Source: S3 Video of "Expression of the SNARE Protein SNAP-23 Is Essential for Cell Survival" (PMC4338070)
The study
The authors made mice in which the gene for SNAP-23, a SNARE protein used in membrane fusion and exocytosis, can be removed by Cre recombinase. They test what removing it does in lymphocytes in the mouse and in cultured mouse embryonic fibroblasts (MEFs).

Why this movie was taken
It is a control for films of MEFs given a GFP-Cre retrovirus. These are SNAP-23 fl/- MEFs (floxed SNAP-23 transgene, no intact endogenous gene), mock-infected one day after plating, so without GFP-Cre. The caption calls the line 75.1, but the paper's text lists 75.1 as fl/+, so the clone label is uncertain. Single field, grey differential interference contrast (DIC); in this series green would mark GFP-Cre cells. Confocal microscope, 20x objective, 37°C stage with CO2, filming from 4 days after mock infection. Stated as one image every 20 min for 30 h, but 76 frames at that interval make about 25 h. Pixel size 0.44 µm (1024 pixels, about 450 µm across). No clock or scale bar noted.

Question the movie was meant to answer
How do the shape, behaviour and number of fibroblasts not given GFP-Cre change, if at all, over about a day of imaging?

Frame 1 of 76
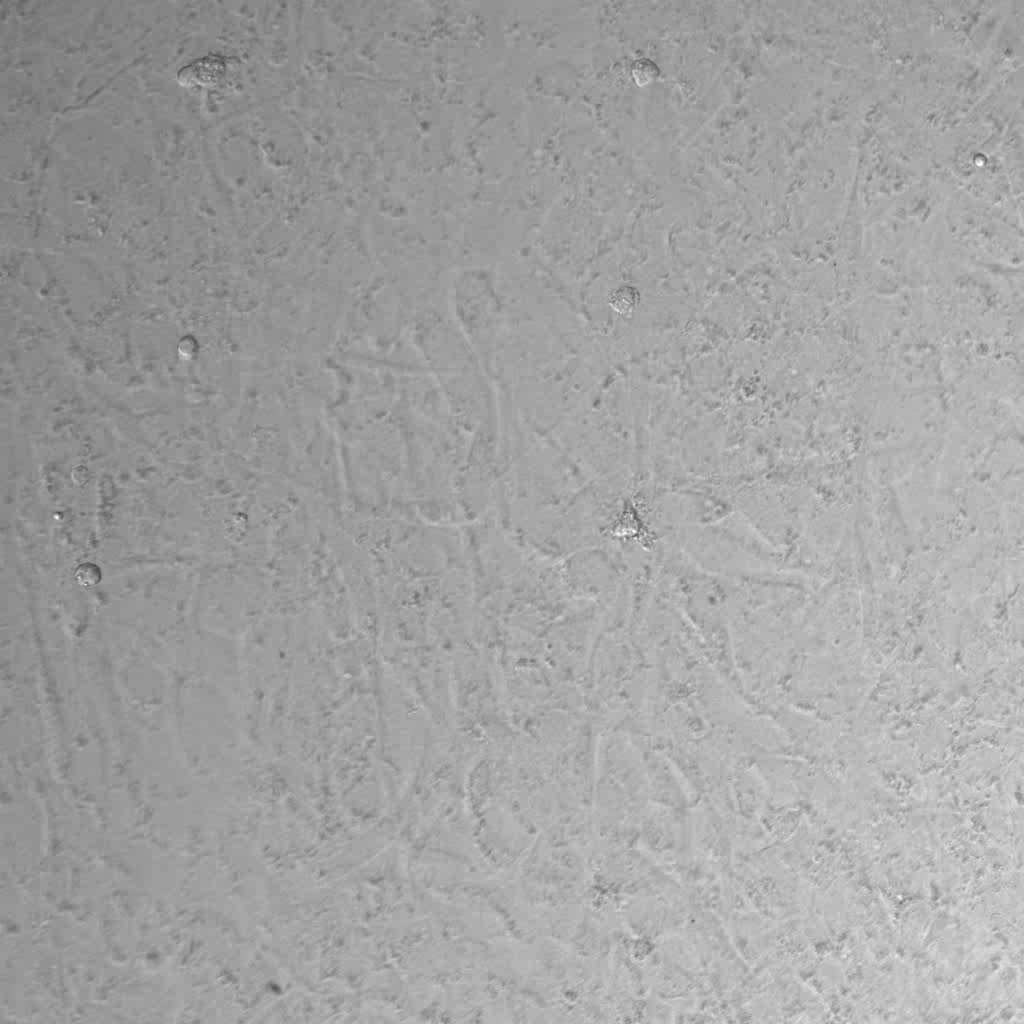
These fibroblasts are attached and spread into a thin, crowded layer, the expected state of a healthy MEF culture. They are so flat that DIC shows mainly low-contrast edges, long ridges or processes, and patches of granules, probably vesicles and other organelles around the nuclei. Individual borders are hard to trace, so cell number can't be read reliably here.

A spread fibroblast holds the substrate through integrin adhesions and actin, and keeps renewing its surface by endocytosis and exocytosis. SNAP-23 works at the plasma membrane: with syntaxins it pairs with VAMPs on arriving vesicles to drive fusion, delivering membrane, receptors and secreted proteins. Without GFP-Cre, these cells should keep the floxed SNAP-23 transgene, and no GFP signal is seen. Their behaviour over the next day is the baseline for separating effects of SNAP-23 loss from those of crowding, culture or imaging.

A few cells or cell remnants stand out from the layer. Several are compact and round, about 10 µm across, small for a mitotic MEF, so they are more likely dying or loosely attached than dividing. A shrunken, angular, granular body near the centre also looks like a dying cell. One frame can't settle these fates, but some background loss seems present already.

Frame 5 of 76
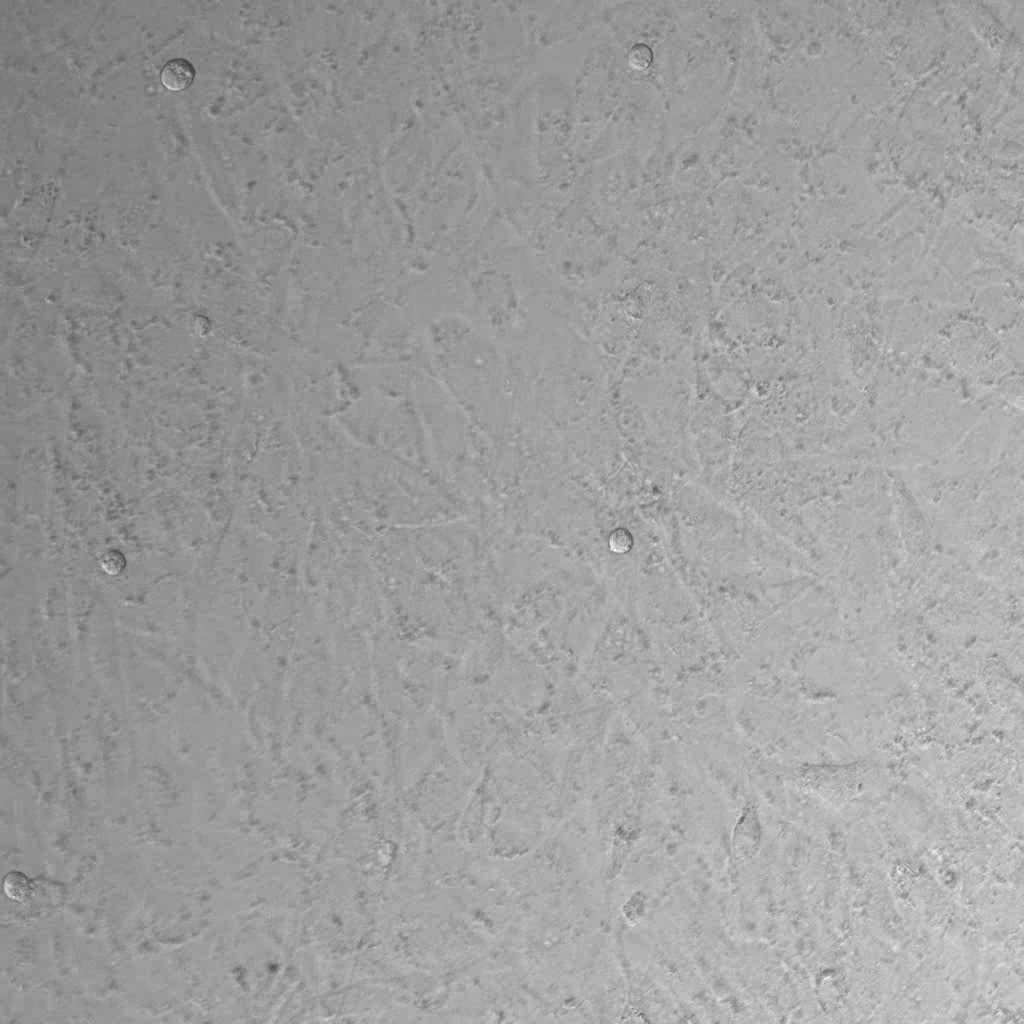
Over about 80 minutes, the flat fibroblasts keep remodelling their edges and processes while the layer stays spread and continuous. They are still crawling and turning over adhesions, probably with normal membrane traffic behind it, though DIC can't show fusion events.

The shrunken, angular body near the centre draws in to a smooth sphere about 11 µm wide, leaving granular material beside it. The irregular clump near the upper left also rounds, through a crescent, to about 15 µm. Losing adhesion while cortical actomyosin contracts would explain both. Their intact outlines make my earlier "dying" label less secure: detachment, late death after blebbing, or, for the larger one, mitotic rounding remain possible. No division is visible.

One granular round body sinks into the layer's texture, by flattening or breaking up. Conversely, an oval cell that becomes distinct in the lower right lengthens into a spindle, suggesting it is attached and respreading. So rounding in this control isn't simply one-way loss.

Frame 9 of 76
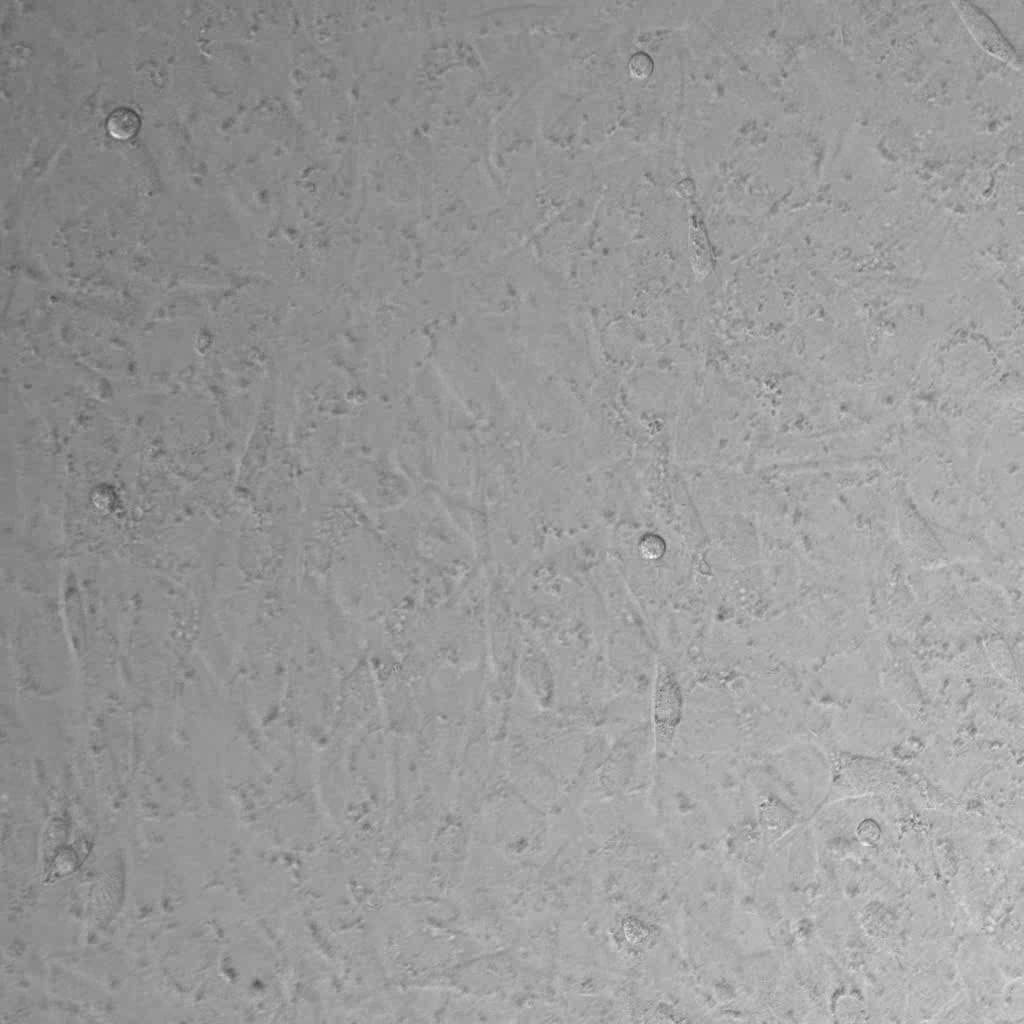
The attached fibroblasts are actively migrating and changing shape, and several now stand out from the flat layer as thicker spindles. In the lower right, a granular cell visible from about 20 minutes in narrows into a spindle and shifts roughly 15-20 µm over the next hour. Its broader neighbour moves a similar distance and ends with concave edges and straight processes. This fits actin-driven protrusion at one end while actomyosin pulls the rear off old adhesions. The earlier oval cell loses its spindle outline, probably by flattening into the layer or passing under neighbours.

The larger sphere at upper left stays about 15 µm wide and undivided for 80 minutes, making mitosis less likely. It drifts about 30 µm while the upper-right sphere barely moves, so it is probably loosely held and carried by cells beneath. A new 10-11 µm round body appears near the broad cell within one interval. Whether it rounded up there or drifted in is unclear. No division or GFP signal is seen.

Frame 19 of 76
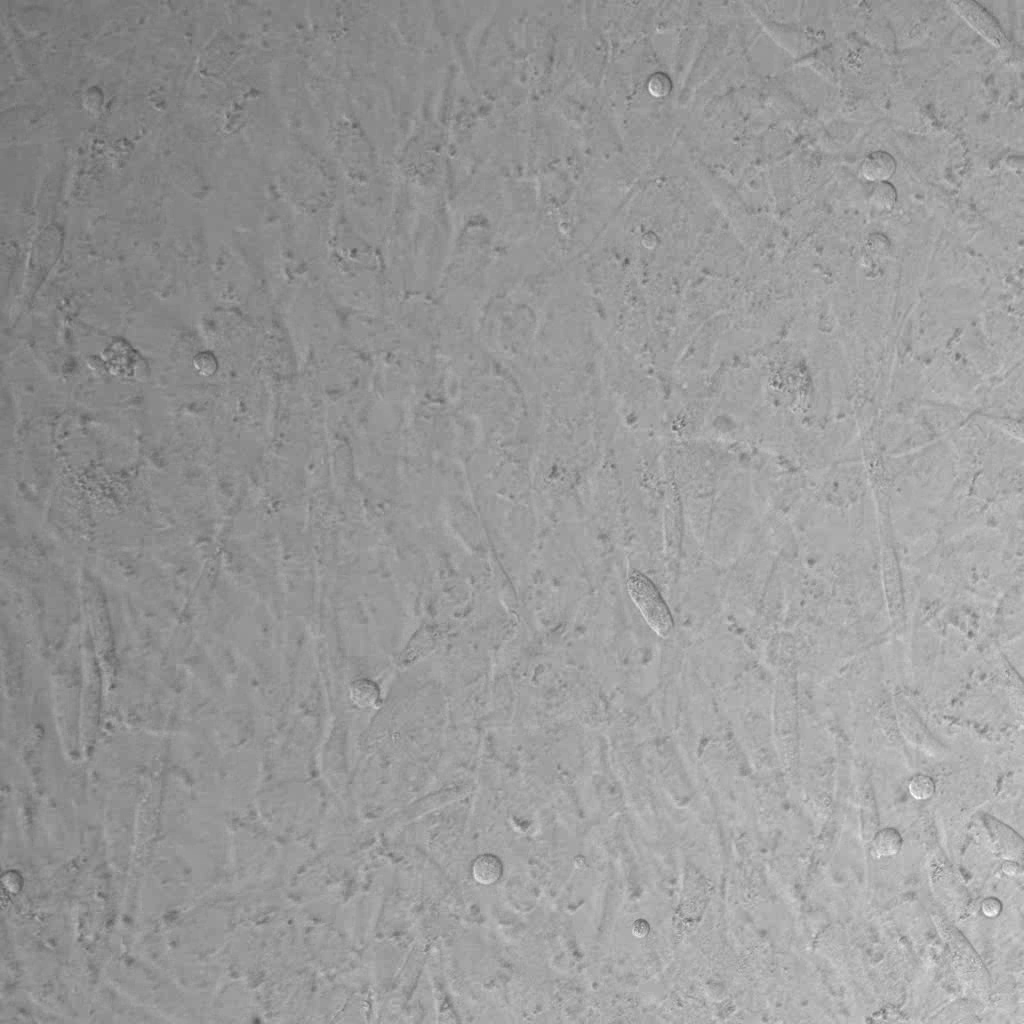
Rounding has become more frequent in this control: over about 3 h 20 min the compact round bodies roughly double, to a dozen or more, while the spread fibroblasts stay attached and form more visible, roughly parallel spindles. This population is probably mixed. The 15 µm sphere at upper left loses its smooth outline and gives way to granular material, favouring death and break-up over mitosis. Near the left edge, a tight cluster of blebs appears within the last 20 min interval, suggesting that another cell is entering apoptosis. The central sphere disappears within about an hour beside a granular cell; spreading, engulfment or loss from focus could explain that. Conversely, at upper right a cell stays rounded at about 15-17 µm for two frames and is then replaced within 20 min by two touching spheres of about 10-13 µm, sizes that suit daughters. This is the first probable division, although the furrow fell between frames.

The granular spindle below the centre travels roughly 40 µm, pulls in its tapered ends and becomes oval, then lengthens into a smooth capsule about 30 µm long. Adhesion release with actomyosin contraction probably drives this reversible retraction. Since no GFP signal appears, rounding alone can't mark SNAP-23 loss.

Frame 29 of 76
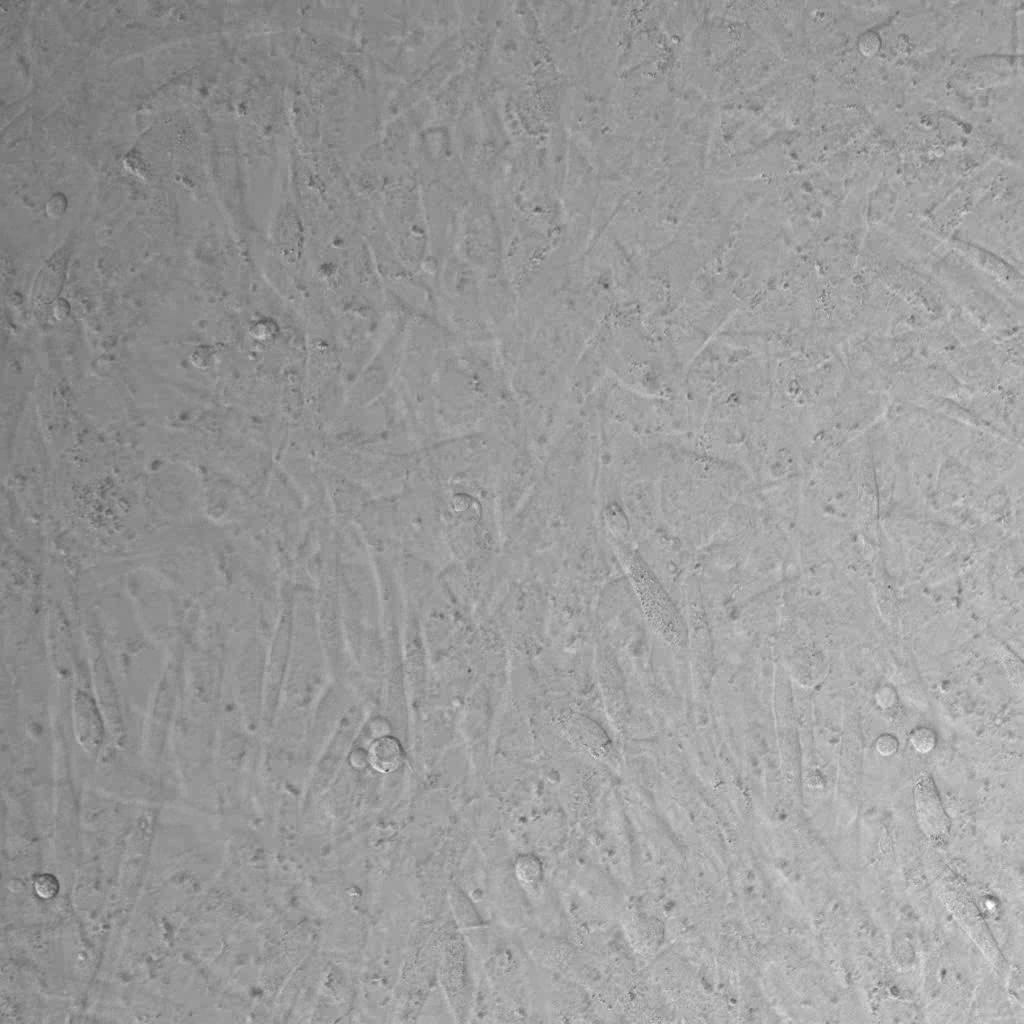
This control culture is still turning cells over, with division and respreading alongside death, while the layer stays continuous. In the upper centre, a cell rounds up, is replaced by a touching pair one interval later, and the pair is gone within another 40 min. That sequence suits mitosis followed by daughters flattening, although no furrow is seen. Of the earlier upper-right pair, one outline remains 20 min later. At about 12-13 µm it matches a daughter rather than the larger parent, so its sister probably flattened first; it then lengthens and loses its own outline within about an hour.

The granular capsule right of centre grows tapered ends and reaches about 50 µm within 100 min with little net travel, so its retraction was reversible; renewed adhesion and actin protrusion probably drove this. At lower right, a cell rounds to about 17 µm, then flattens out of view.

Death also continues. The blebbing cluster near the left edge separates into several smooth spheres within about an hour, as apoptotic fragmentation would. The upper-right sphere, crisp since filming began, turns granular and fades within an hour. A second cluster of blebs appears within 20 min left of centre, then over about 2 h resolves into a 15 µm sphere with smaller bodies, suggesting apoptotic blebbing and swelling, though a drifting clump could have settled there.

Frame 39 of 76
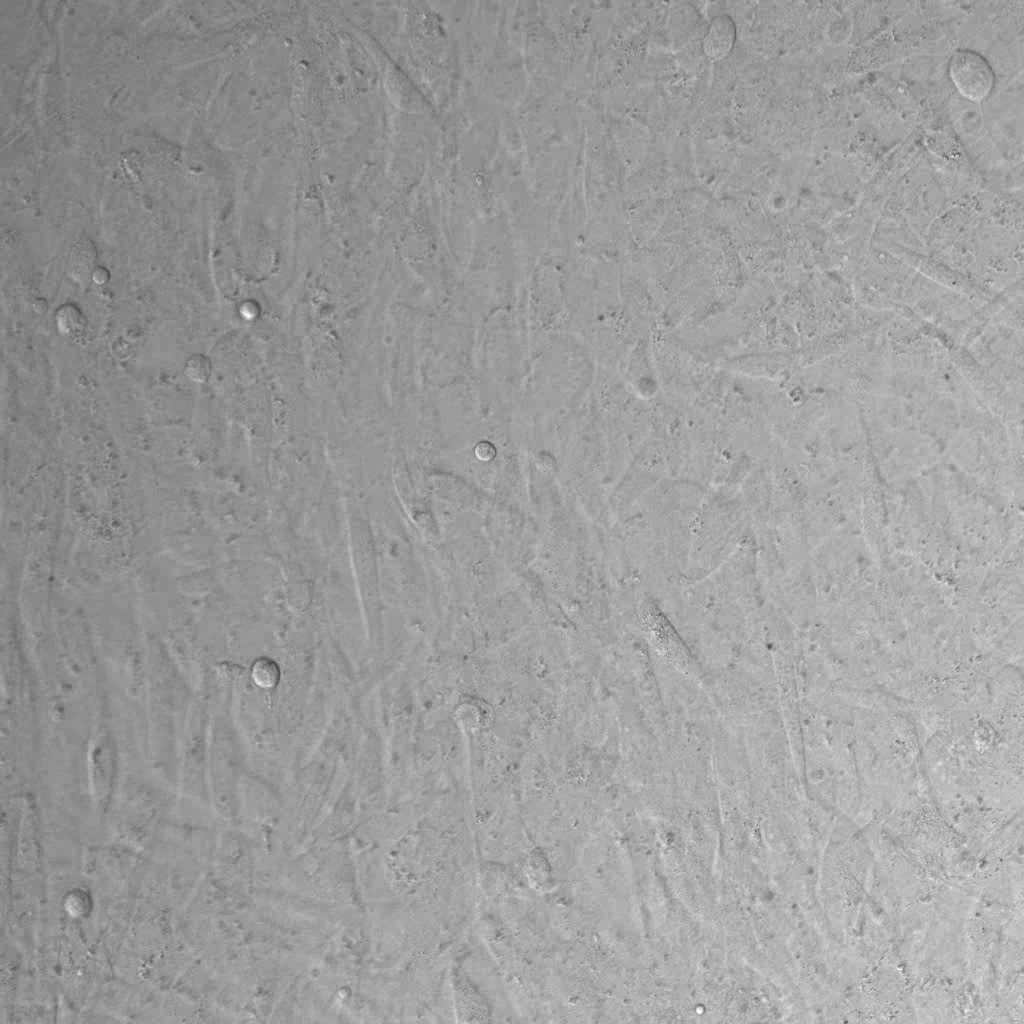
Death in this control now looks better supported. The 15 µm sphere left of centre loses its satellite bodies and stays smooth for about an hour. It then swells slightly, turns granular, and collapses within about 20 min to a faint remnant. That suggests late membrane failure after apoptosis (secondary necrosis). A nearby cell repeats the earlier sequence: a tight cluster of blebs appears within 20 min, persists for roughly an hour, then becomes a smooth 13 µm sphere. Caspase-driven actomyosin contraction probably produces the blebs, and the repeat makes my drifting-clump alternative less likely.

Division continues too. Near the left edge, a cell rounds to about 18 µm and within 20 min is replaced by two touching rounded bodies, probably daughters. One flattens from view over the next hour while the other stays compact, so sisters need not respread together. Near the upper right, two smooth oval cells become distinct within about 40 min. The larger measures about 20 by 23 µm, bigger than the dying spheres, so mitotic rounding is plausible, but neither has divided. The three round bodies at lower right disappear one by one, by spreading or detaching. The fibroblast layer stays continuous with no GFP, so these losses can't be attributed to Cre.

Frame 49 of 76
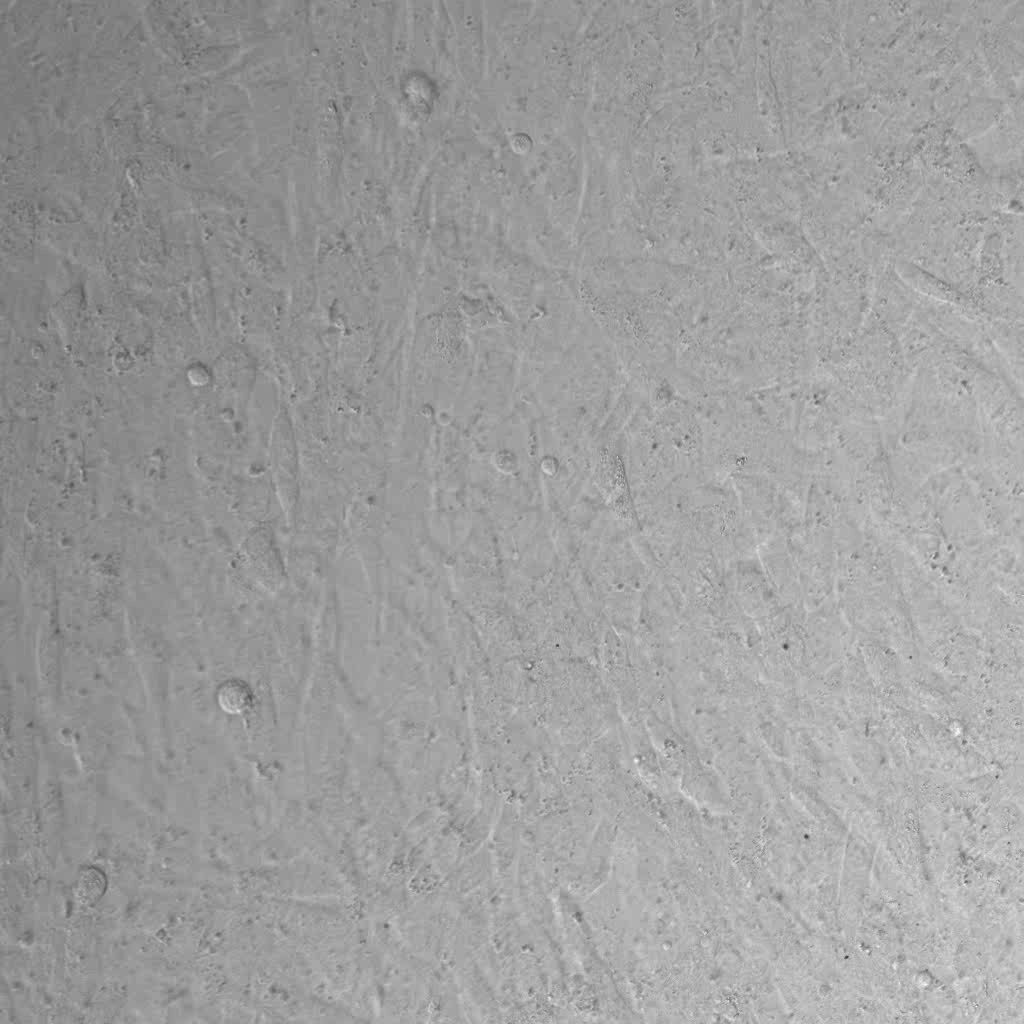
Dividing cells are the clearest events now, showing that this control population is still cycling. At upper left, a cell rounds to about 18 µm and 20 min later is two touching spheres of about 12-13 µm, still in contact as the interval ends. At lower right, another rounds to about 18 µm within 20 min, is replaced by a touching pair in the next frame, and the pair flattens and draws out within about 40 min. Of the two upper-right ovals, the larger gives way to two fainter outlines within 20 min and then vanishes. In the smaller one's place, an enlarged oval lengthens and becomes two lobes joined at a narrow waist before fading, probably a furrow caught late in cytokinesis.

Death runs alongside. The dying sphere left of centre stays about 13 µm wide and smooth-edged for most of the interval, then swells to about 16 µm and turns granular, so its membrane is probably failing and letting in water. A bright sphere at upper left, crisp for over five hours, collapses to a small remnant within 20 min without clear swelling. Three 6-7 µm bodies appear and go within about 100 min, small enough to be apoptotic bodies, later engulfed or washed away.

The granular spindle right of centre migrates roughly 70 µm in 200 min, about 20 µm/h, so attached cells still have working adhesion turnover. The layer stays continuous, without GFP.

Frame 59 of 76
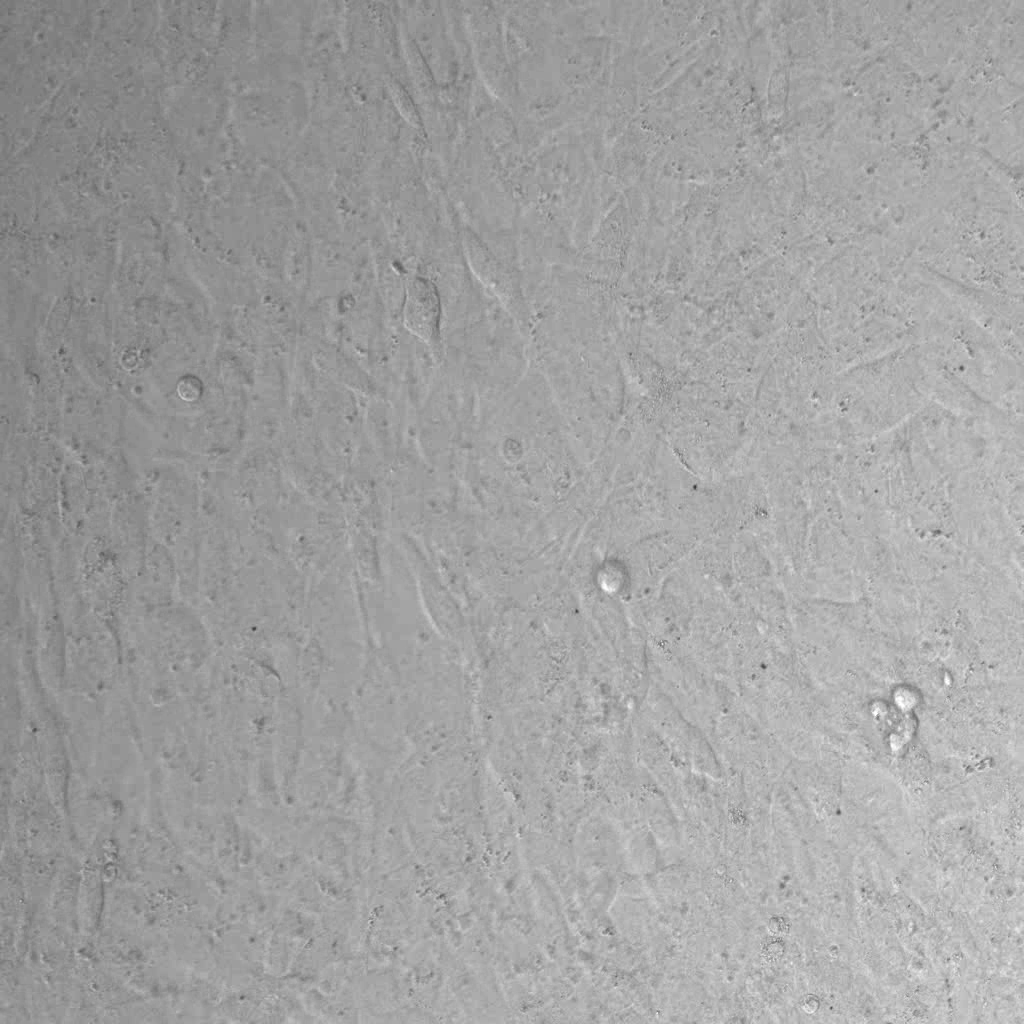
Both division and death stay frequent in this control interval. Left of centre, a spread-out cell rounds to roughly 18 µm and is replaced within one 20 min interval by two touching spheres; 40 min later only a faint outline remains, and then nothing. Like the upper-left pair, whose members flatten side by side within about 40 min, this fits cytokinesis and then daughters rebuilding adhesions, though the furrow fell between frames.

At upper left, one cell runs the whole death course in about two hours: blebs appear within 20 min, draw into a smooth sphere, and the sphere enlarges, turns granular and is gone. The swollen sphere left of centre shrinks to a small granular remnant within 20 min, and a granular sphere at lower left collapses to debris within about an hour, as secondary necrosis predicted. Right of centre, another cell becomes a blebbing cluster, then over about 80 min draws into a smooth oval and finally a 13 µm sphere, probably as actomyosin-driven blebbing subsides. A fresh 22 by 31 µm cluster of blebs appears at lower right within 20 min, where long, straight cell edges had stood for over an hour. Its spread parent probably detached and contracted.

Apoptosis-like death therefore recurs without visible GFP-Cre, while the surrounding fibroblasts keep the layer continuous.

